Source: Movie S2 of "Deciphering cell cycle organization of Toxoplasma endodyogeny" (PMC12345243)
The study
The authors build fluorescent cell cycle reporter lines (ToxoFUCCI) in the parasite Toxoplasma gondii and use them to work out how the cell cycle of the tachyzoite, its fast-dividing form, is organised. Tachyzoites divide inside a vacuole in the host cell (the lines are grown in human foreskin fibroblasts).

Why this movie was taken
It is part of the real-time description of DNA replication in untreated parasites. The ToxoFUCCI-S line (type I RH background) carries the DNA replication factor TgPCNA1 fused to two copies of NeonGreen (green). The protein is nuclear, either diffuse or in bright aggregates, which the authors read as active replication forks. One fluorescence panel on black is shown, with four drawn grey outlines, presumably individual parasites (not stated), and the printed label "basal end" below the group. The file has 7 frames. The frame interval for this movie is not stated, and no clock or scale bar is visible in the frames checked.

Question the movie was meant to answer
How do the amount, pattern and position of the TgPCNA1 signal change over time during S-phase, and do the parasites behave alike?

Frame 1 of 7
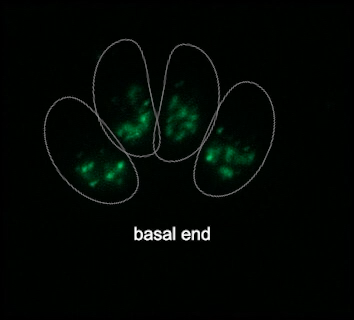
Four *Toxoplasma* tachyzoites, probably sisters from two earlier divisions, sit in a rosette with their basal ends converging. Each will normally divide by endodyogeny, copying its genome and then building two daughters inside the mother. TgPCNA1 serves that copying: in other eukaryotes PCNA is a ring that encircles DNA and holds the polymerase on the template, so clamps loaded at many nearby forks gather into replication foci, while unloaded protein stays diffuse in the nucleus. The movie asks how this pattern evolves through S-phase, and whether nuclei sharing a vacuole keep the same schedule.

All four parasites appear to be in S-phase already, since TgPCNA1 is clustered rather than evenly spread, and it lies in the middle to basal part of each cell, where the nucleus is expected. Their patterns differ. The outer two concentrate the clamp in a few compact, bright foci, with fainter patches between them in one; one inner parasite has a curved basal band with weaker patches toward the apex, and the other a dimmer, mesh-like distribution. The sisters may be at slightly different points of replication, but a focal plane cutting each nucleus differently could produce similar variety. One frame cannot order these patterns as early or late.

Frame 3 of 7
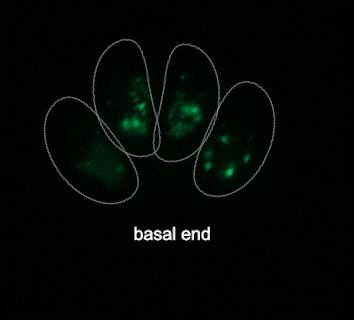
The sisters are moving through S-phase out of step, and one outer parasite has nearly finished copying its genome. Most of its compact TgPCNA1 foci have dissolved into a haze across the nuclear region, as expected if the clamps came off the DNA; in human cells the loss of the last PCNA focus marks the end of S-phase (PMC3447815). Two weak spots persist at the edges of the haze, so a few sites may still be replicating. Its total signal has also halved while one inner sister's has hardly changed, so uniform bleaching cannot explain the change, but some loss of the protein or a shift in focus may add to clamp release.

The opposite outer parasite has cleared its broad patches and keeps about five separate puncta, much like its sister before the haze, so it probably has fewer, clustered sites still replicating. In the inner pair, TgPCNA1 is regrouping: the curved band has broken into compact foci, and the mesh has gained a bright cluster on one side. Together these suggest an order of mesh, clusters, few foci, then diffuse, and favour real asynchrony over focal-plane differences alone.

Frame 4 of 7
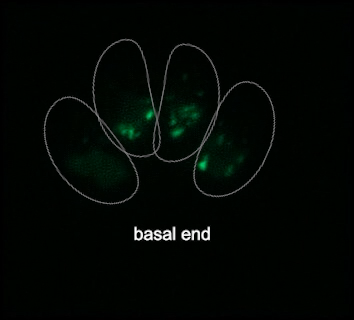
The three replicating sisters keep shifting where they copy DNA, while the outer parasite that went diffuse now loses its last two weak spots. Only a TgPCNA1 haze is left across its nuclear region, slightly dimmer than before, which makes a brief pause or focus slip less likely and supports clamp unloading at the end of S-phase.

The opposite outer parasite has dimmed most of its puncta, including the formerly brightest, while one at the basal side of the nuclear region has brightened and a haze strengthens between them. Probably most of its forks are finishing and a late-replicating domain still holds clamps, though nuclear rotation could also change which foci are in plane.

In the inner pair, one parasite has lost its apical patches to a weak haze and keeps a compact focus plus an irregular basal cluster. The other's bright cluster has fragmented and dimmed as a compact basal focus formed, suggesting that clamps are released at some sites and loaded at others. This fits the proposed order, but the foci change too much between frames to be traced individually.

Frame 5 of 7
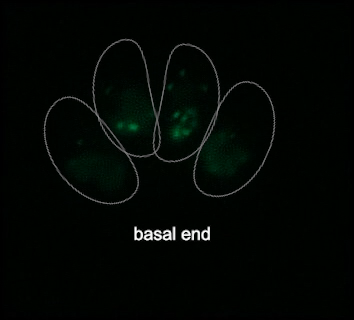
A second parasite has now probably finished copying its DNA. In the outer sister that held a late focus, every nuclear TgPCNA1 focus has gone and a haze fills the nuclear region, brighter than in the opposite outer parasite, which stays diffuse. Because the haze strengthened as the foci vanished, clamps released from DNA into the nucleoplasm explain this better than loss of the protein or nuclear rotation.

One inner sister appears to be approaching the same point: its lateral focus has disappeared and its basal cluster has shrunk to two compact foci, while diffuse TgPCNA1 spreads apical to them. The other inner sister lags, with several small foci in a loose ring and a brighter basal pair, so many sites probably still replicate. All four may thus follow one program, offset in time.

Three faint puncta sit at or beyond the apical edge of the nuclear signal in this lagging parasite, where one or two have been present since the start, so they are not a product of late replication. They may lie outside the nucleus; their identity is unclear.

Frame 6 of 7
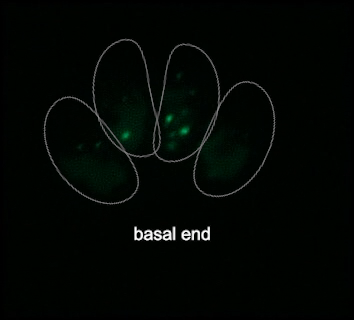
The lagging inner sister now appears to be entering late S-phase. Its loose ring of small TgPCNA1 foci has given way to two compact, bright ones, with a few weak patches basal to them and a faint haze toward the apex. Clamps have probably left most sites while a few late-replicating domains hold dense clusters of forks. Because these foci are brighter than those of the ring, simple fading cannot explain the change, though nuclear rotation may contribute.

The other inner sister is one step ahead: its pair of foci is down to a single focus within diffuse TgPCNA1, so replication is probably close to done there.

Both outer parasites remain diffuse, supporting completed replication. The later finisher has lost about a quarter of its signal while the first finisher's held steady, so protein loss or focus explains the dimming better than bleaching. Its haze is now notched on the apical side, like a horseshoe. If the haze fills the nucleus, this could be the two-lobed shape nuclei take while entering daughter buds (PMC9600614), although one optical view cannot prove it. Two faint puncta at the apical edge of the first finisher's haze look more like the unidentified apical spots than restarted replication.

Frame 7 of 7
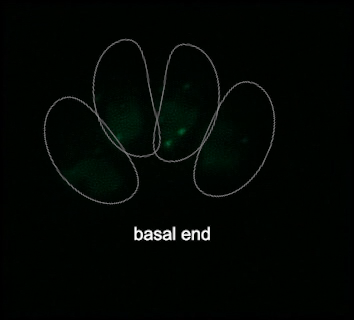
A third parasite has almost finished copying its genome, and the last one is close behind. In the inner sister that kept a single focus, TgPCNA1 has shrunk to a faint spot at the basal edge of an even haze, so its last clustered clamps are probably coming off.

The lagging inner sister still has two foci, but not quite the same pair. One bright focus has gone, its neighbour has dimmed, and a compact focus now sits where a weak basal patch lay. Diffuse TgPCNA1 has risen on the apical side, which favours clamp release over bleaching alone, although nuclear rotation could have shifted the foci.

Both outer parasites stay diffuse, but the later finisher keeps fading: it loses another third of its signal, against about a tenth in the first, and is now the fainter of the two. Its horseshoe has shrunk to a basal block with a faint apical extension, so protein loss or a nucleus leaving focus is likely. The first finisher's two puncta have faded and its sister shows a single faint one, so these spots come and go and are unlikely to mark restarted replication.

Overall, the four probably share one sequence, from many sites to few to diffuse, run at staggered times. Budding itself is unlabelled.

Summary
Each tachyzoite copies its genome once before dividing. TgPCNA1, the sliding clamp that holds the polymerase on DNA, gathers where many forks work together and spreads through the nucleus once unloaded. This movie covers the end of that process. All four parasites in the rosette start with clustered TgPCNA1 (frame 1, repeated as frame 2), so all are probably in S-phase. By frame 3 one outer parasite has a faint haze with two weak spots, which are gone by frame 4, suggesting completed replication. The other outer parasite keeps about five puncta in frame 3, loses most by frame 4 and is diffuse by frame 5. The inner pair runs later. One narrows from a band and patches to two foci (frame 5), one (frame 6) and a faint basal remnant (frame 7). The other passes from mesh through a loose ring with a brighter basal pair (frame 5) to two dominant foci (frame 6), and still has two in frame 7. The parasites thus probably share one sequence, from many sites to few to none. Without a frame interval, these stages cannot be converted to minutes.

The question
The movie answers this partly. Pattern is clearest: TgPCNA1 goes from broad clusters to a few compact foci to diffuse (frames 1, 3–7). Position changes too: the last foci lie mostly toward the basal side of the nuclear region. Amount falls: by frame 7 each parasite keeps only about a quarter to two fifths of its starting signal in view. The falls are not simultaneous, the first finisher halving by frame 3 while the slowest sister barely changes, so uniform bleaching cannot explain them; protein loss and focus may both contribute. Some foci brighten on the way (frame 6), and haze can rise as foci vanish (frame 5), which supports release from DNA. The parasites follow a similar order but not the same schedule (frames 3–7). S-phase entry is not seen here. In the companion movie of replication onset, a large focus appears within a haze in one parasite, so a focus in haze marks late S-phase only when the time order is known. One parasite never finishes, and four cells are few.

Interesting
First, the last strong foci are basal: in the inner pair (frames 5–7), and basal and lateral in the second outer parasite (frame 4). Toxoplasma centromeres stay clustered near the centrosome (PMC7343853), which sits apical of the nucleus for much of the cycle (PMC8113025), so these sites are probably not centromeric. Confidence is low to moderate, because nuclei can rotate and signal is biased basally throughout. Three-dimensional imaging with centromere, telomere and nuclear-envelope markers, plus replication-timing sequencing, would test this.

Second, the later outer finisher's haze becomes notched on its apical side (frame 6) and then fades further (frame 7). The nucleus may be becoming two-lobed as daughters form (PMC9600614). Confidence in the shape is moderate, in the explanation low. A daughter-bud marker with a nuclear marker would test it.

Third, both outer parasites become diffuse before either inner one. Each pair might come from one mother and inherit its timing, or this may be chance. Confidence in the order is good, in the explanation low; lineage tracking across many vacuoles would separate these.

Fourth, faint puncta lie at or beyond the apical edge of the nuclear signal. In the slowest parasite one to three are present in every distinct frame (most in frame 5), and others come and go in parasites that have finished. They could be apicoplast-associated, vesicles, autofluorescence or extranuclear TgPCNA1, although three at once argues against a single apicoplast. Confidence that they are extranuclear is moderate, in their identity low. Untagged parasites and nuclear, apicoplast and vesicle markers would test this.

